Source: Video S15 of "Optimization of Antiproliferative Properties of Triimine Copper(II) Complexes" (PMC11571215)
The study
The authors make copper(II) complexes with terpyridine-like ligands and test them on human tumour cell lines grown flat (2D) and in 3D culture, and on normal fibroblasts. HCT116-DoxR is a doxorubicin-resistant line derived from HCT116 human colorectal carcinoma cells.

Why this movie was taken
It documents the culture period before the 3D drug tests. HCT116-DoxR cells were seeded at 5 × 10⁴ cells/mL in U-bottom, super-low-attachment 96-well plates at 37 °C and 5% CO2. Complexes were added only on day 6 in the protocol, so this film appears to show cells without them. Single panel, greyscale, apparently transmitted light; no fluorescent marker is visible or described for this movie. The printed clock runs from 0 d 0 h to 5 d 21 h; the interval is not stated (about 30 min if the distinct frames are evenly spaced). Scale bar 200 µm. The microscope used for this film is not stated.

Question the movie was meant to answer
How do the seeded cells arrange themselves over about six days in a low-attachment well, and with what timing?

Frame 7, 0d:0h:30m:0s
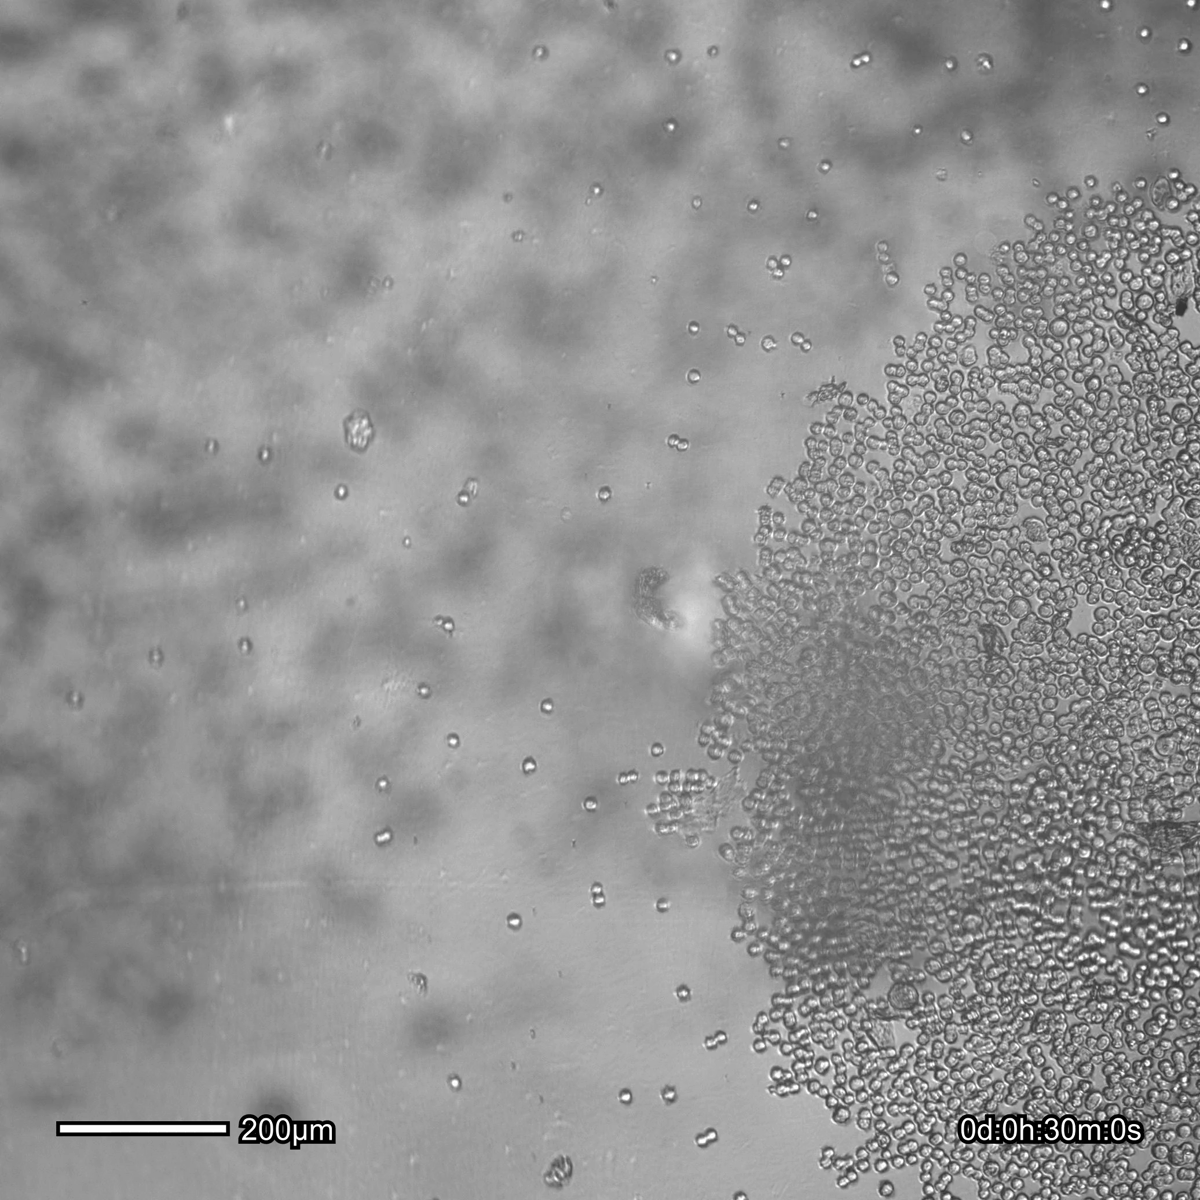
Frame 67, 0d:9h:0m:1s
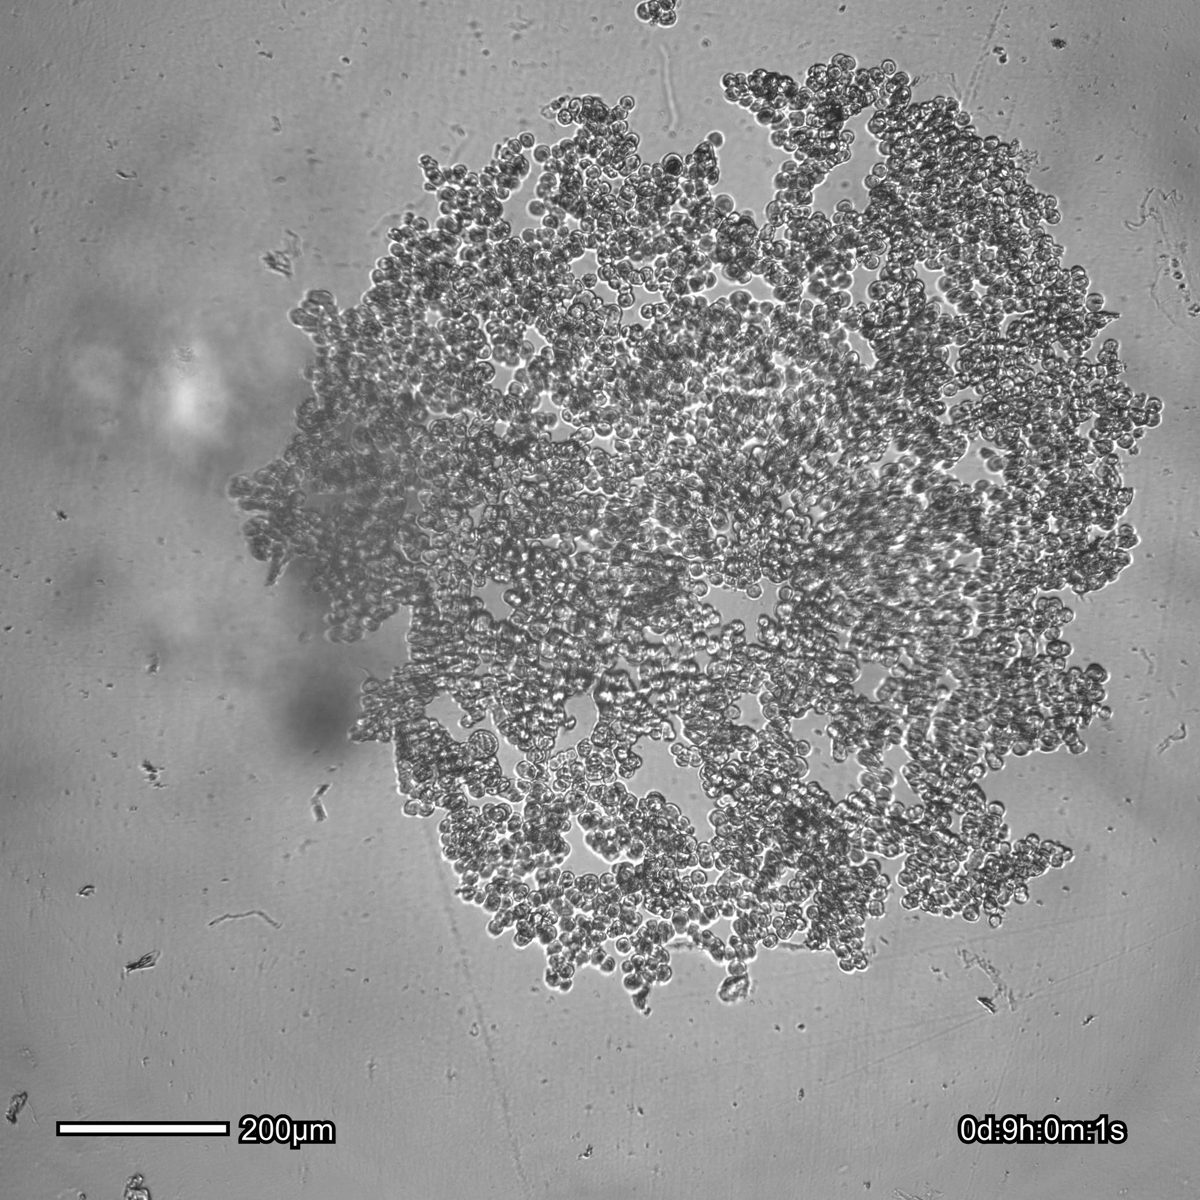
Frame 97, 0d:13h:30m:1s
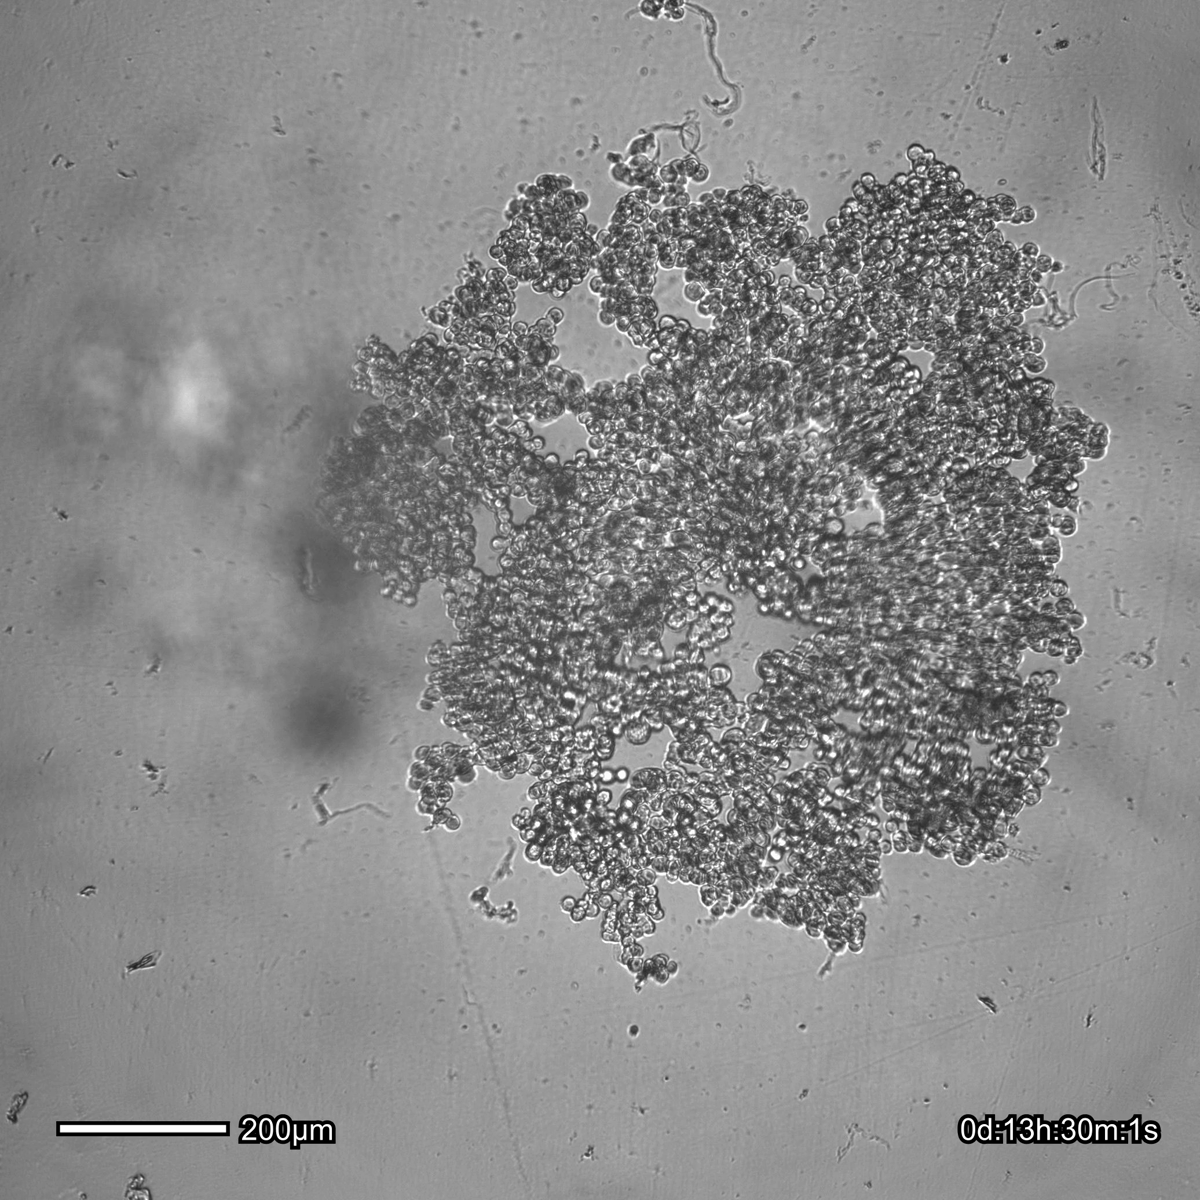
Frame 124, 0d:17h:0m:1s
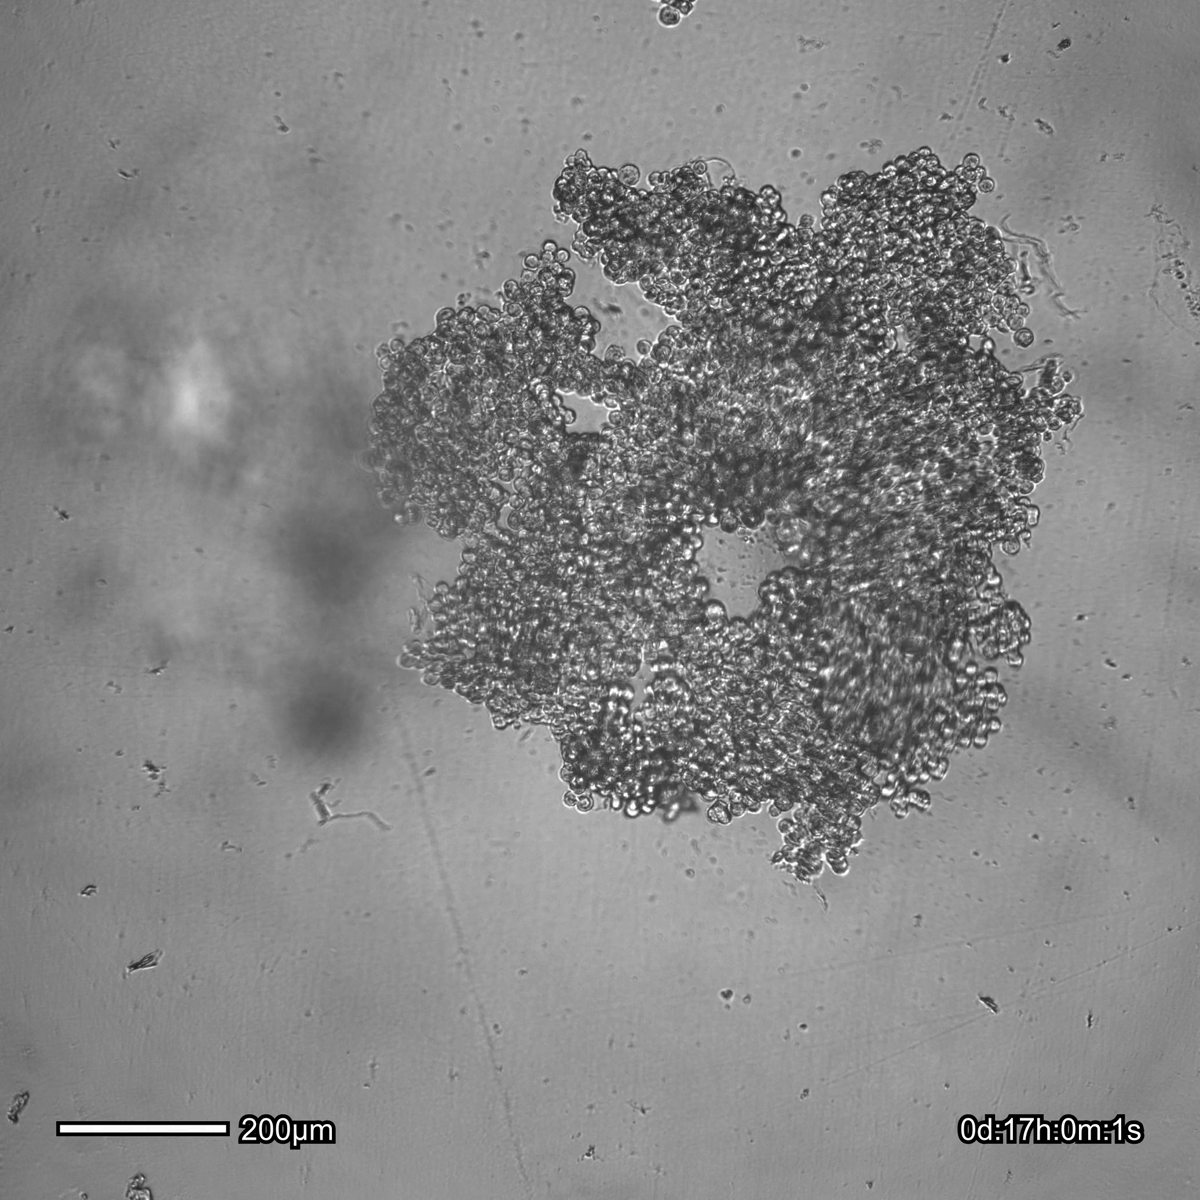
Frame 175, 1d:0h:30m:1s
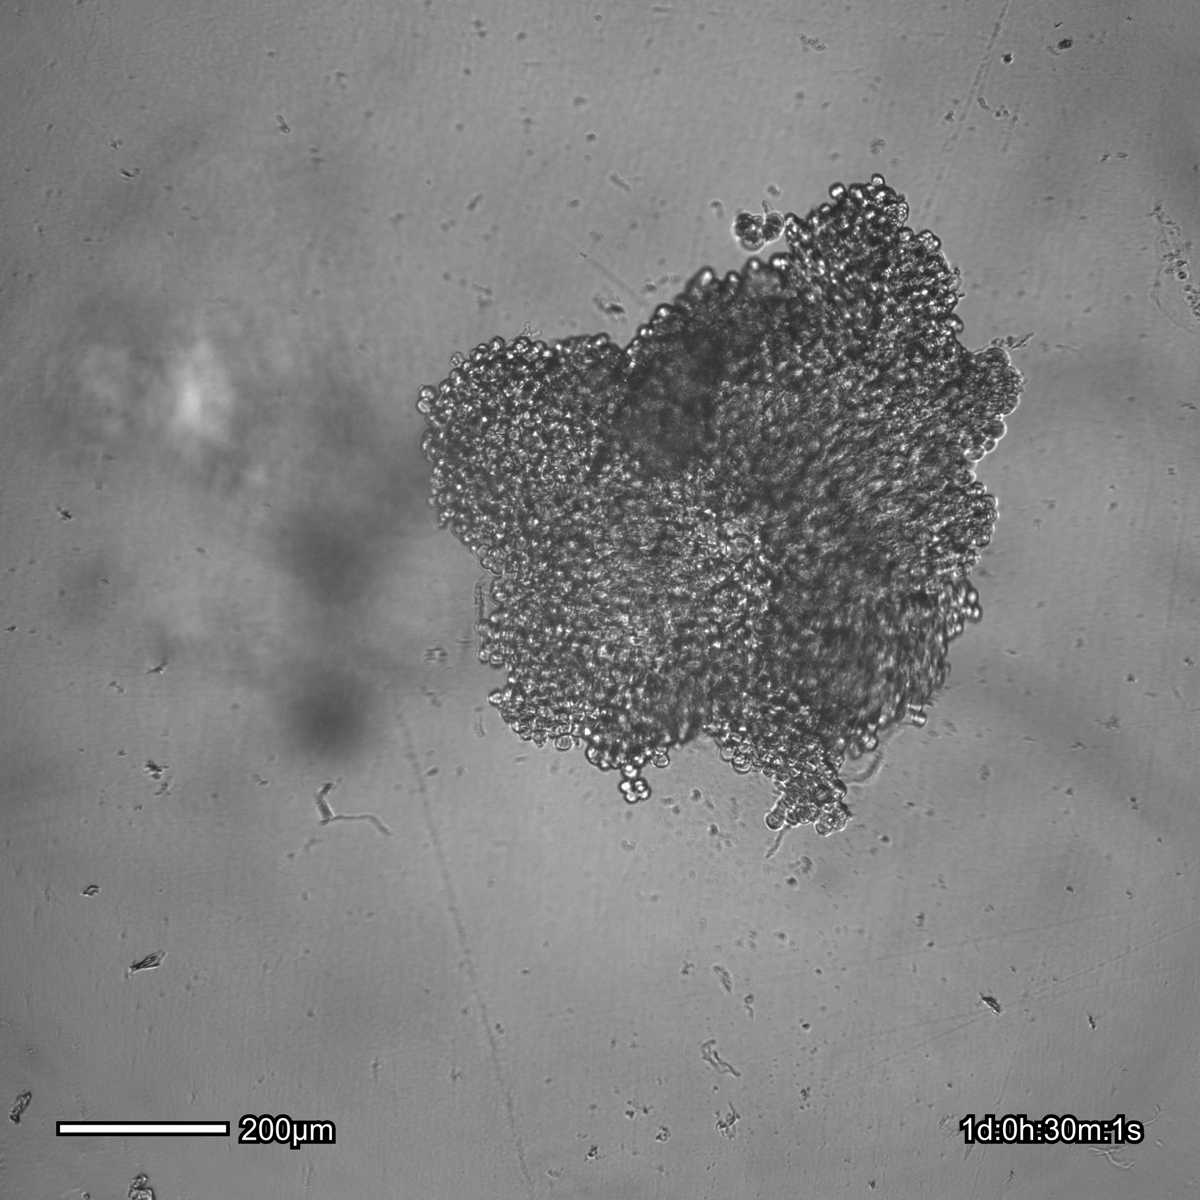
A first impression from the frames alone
A hole opens and persists near the bottom of the bowl, where gravity should push cells together. Seen: gaps open from about 4 h inside a disc that is already shrinking. One near the disc centre widens, rounds to about 100 µm by 17 h, and closes only around 23 h. Established: on a non-adhesive curved floor, gravity favours filling the middle. Inference: a growing central hole is hard to explain by passive settling, so cells around it are probably pulling on one another strongly enough to tear the sheet, as in dewetting of a cohesive film. That the hole later rounds and closes, although probably wider than the sheet is thick, suggests whole-disc contraction or edge tension then takes over. The lowest point of the well is assumed to lie near the disc centre.

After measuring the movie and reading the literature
Holes open and close as spheroid forms
In one well, as colon cancer cells on a non-stick curved floor gathered into a ball, many bare patches opened among them, and one of these, about 100 µm wide and near but not at the estimated lowest point, outlasted the rest and closed only after about 23 hours.

What is missing first: one well, no perturbation, no control film, and velocity mapping that failed while the hole opened. The cause is therefore untested.

The observation itself holds. HCT116-DoxR cells in a low-attachment U-bottom well first settle into a nearly continuous disc. From about 3.5 h, 22-33 enclosed bare patches are present at a time while the disc shrinks. One, visible by eye at 5-5.5 h, grows to 7,724 µm2 at 15.5 h, about 99 µm across, as the disc falls from 0.97 to 0.59 mm2. It shrinks quickly between 17 and 19 h and is nearly gone at 23 h. Floor specks show through it and the stage is stable while it grows. It partly fills out but keeps a scalloped edge, so 'rounds' is only partly right.

The mechanical reading is only partly supported. The hole is ordinary at birth: 18th of 28 gaps at 6 h and 31st of 35 at 7 h. It is the longest-lived of 189 tracked gaps (16.5 h), but not alone: 5 of 189 last at least 6 h and 4 of those 5 lie at 0.47-0.70 of the disc radius; one off-centre gap reached a larger area (8,786 µm2). Only 7 tracks began in the central quarter of the radius and 1 of 7 lasted 3 h. Lifetime does not depend on radius (Spearman -0.06, p = 0.43), which refutes my own first idea that interior gaps simply outlive edge gaps. So its central position may be chance. It also lies 59-134 µm from two proxies for the low point, which themselves differ by about 64 µm. So close to a bowl's bottom the sideways pull of gravity should be small (assumed well radius), which weakens the paradox.

What remains is cohesion, by inference: loose cells gathered into the disc within about 1-1.5 h, so a gap that grows for ten hours implies cells holding one another. This does not tell actomyosin tension from adhesive clustering. No outward flow was detected around the hole, on too few windows to exclude it. Closure could be contraction, edge tension or infilling.

The paper's passages and Figures 4, 5, S15 and S16 show or describe only viability and finished spheroids. Holes early in spheroid formation are reported as frequent in non-adhesive microwells (PMC6023212), and contractile holes before clustering are described in adherent smooth muscle. New here is only the measured history of one hole in one round-bottom well. A myosin or cadherin block beside fixed cells, filmed every 2 min in many wells, would decide.

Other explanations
1) Dewetting-like tearing by actomyosin tension (the reader's reading). For: 1 of 1 central hole grows while the disc shrinks, on a floor made for low adhesion. Against: gaps begin in a granular, incompletely joined layer with no rim or recoil seen. The flow test did not work: few trackable windows before about 14 h (median correlation 0.17-0.23); from 13 to 21 h local and global divergence were negative, i.e. no outward flow was detected around the hole even at 13-15.5 h when it was still growing, but 7-19 windows per step is too few to exclude it. About 0.12 as a distinct mechanism; it overlaps with the best explanation.
2) Passive settling or rolling only. For: gravity's lateral pull is weak near the bottom (about 1.8 degrees at 100 um if well radius is about 3.2 mm; assumed). Against: loose cells gathered into the disc within about 1-1.5 h, yet this hole stayed open about 17 h. No fixed-cell or bead control. About 0.03.
3) Artefact (stage jump, refocus, shadow). Against: stable after 6 h, floor specks visible, no shadow there. About 0.02.
4) Hole nucleated by the dark debris particle. For: close by. Against: the particle is embedded in cells to its left and the hole opens separately. About 0.03.
5) Closure by edge purse-string. Possible: 99 um is below the roughly 150 um limit for non-adhesive gaps in keratinocytes. Against: closure overlaps with whole-disc contraction and cells lie in the remnant, so infilling fits too. Untested.
6) Chance survivor: with 189 tracks one must last longest. Only 7 of 189 tracks began within 0.25 R and 1 of 7 lasted 3 h, so its central position may be luck. Not excluded; compatible with the best explanation.

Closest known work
NEAREST: PMC6023212 (opened, passages): bright-field time-lapse of aggregation in non-adhesive agarose microwells; at the initial stage 'holes' (regions lacking cells) often appeared inside the spheroid and were filled by the software. Same: cell-free holes during aggregation on a non-adhesive floor. Differs: stem cells, flat 200 um wells, 100-250 cells, holes not followed. LEFT AS NEW: the size history of one such hole, in one U-bottom well of carcinoma cells.
PMC6361217 (opened, passages): aggregation, compaction and growth over 48 h in epithelial lines; discoid aggregates; cytochalasin D strongly reduces aggregation. Same process and time scale; holes filled in analysis and no hole dynamics in the passages read.
PMC10008632 (opened, passages): contractility-induced holes in smooth muscle sheets on fibronectin, modelled as fracture then dewetting; cites Douezan and Brochard-Wyart, 'Dewetting of cellular monolayers' (not opened). Same: hole before 3D clusters. Differs: adherent sheet.
PMC4309897 (opened, passages): 100 um non-adhesive gaps in keratinocyte sheets close by actin cables; about 150 um is critical. Differs: adherent surround.
PMC13469578, PMC7787963, PMC5773514: seen in search only, not opened.

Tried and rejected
Early segmentations by local SD and texture missed the visible holes or gave no output; replaced by a low-gradient detector checked by eye. PIV was too coarse before about 14 h. Radial streaking as an optical marker of the well bottom ran to the edge of its search grid. Overlap tracking lost the hole across the 6 h stage jump, so onset is by eye. First lifetime measure counted merging as survival; redone with mutual-best links, which removed the claim that interior gaps outlive edge gaps. Most tracks in a check have zero length (median life 0 h) partly because 30 min is too coarse to link small gaps, so short lifetimes are a lower bound.

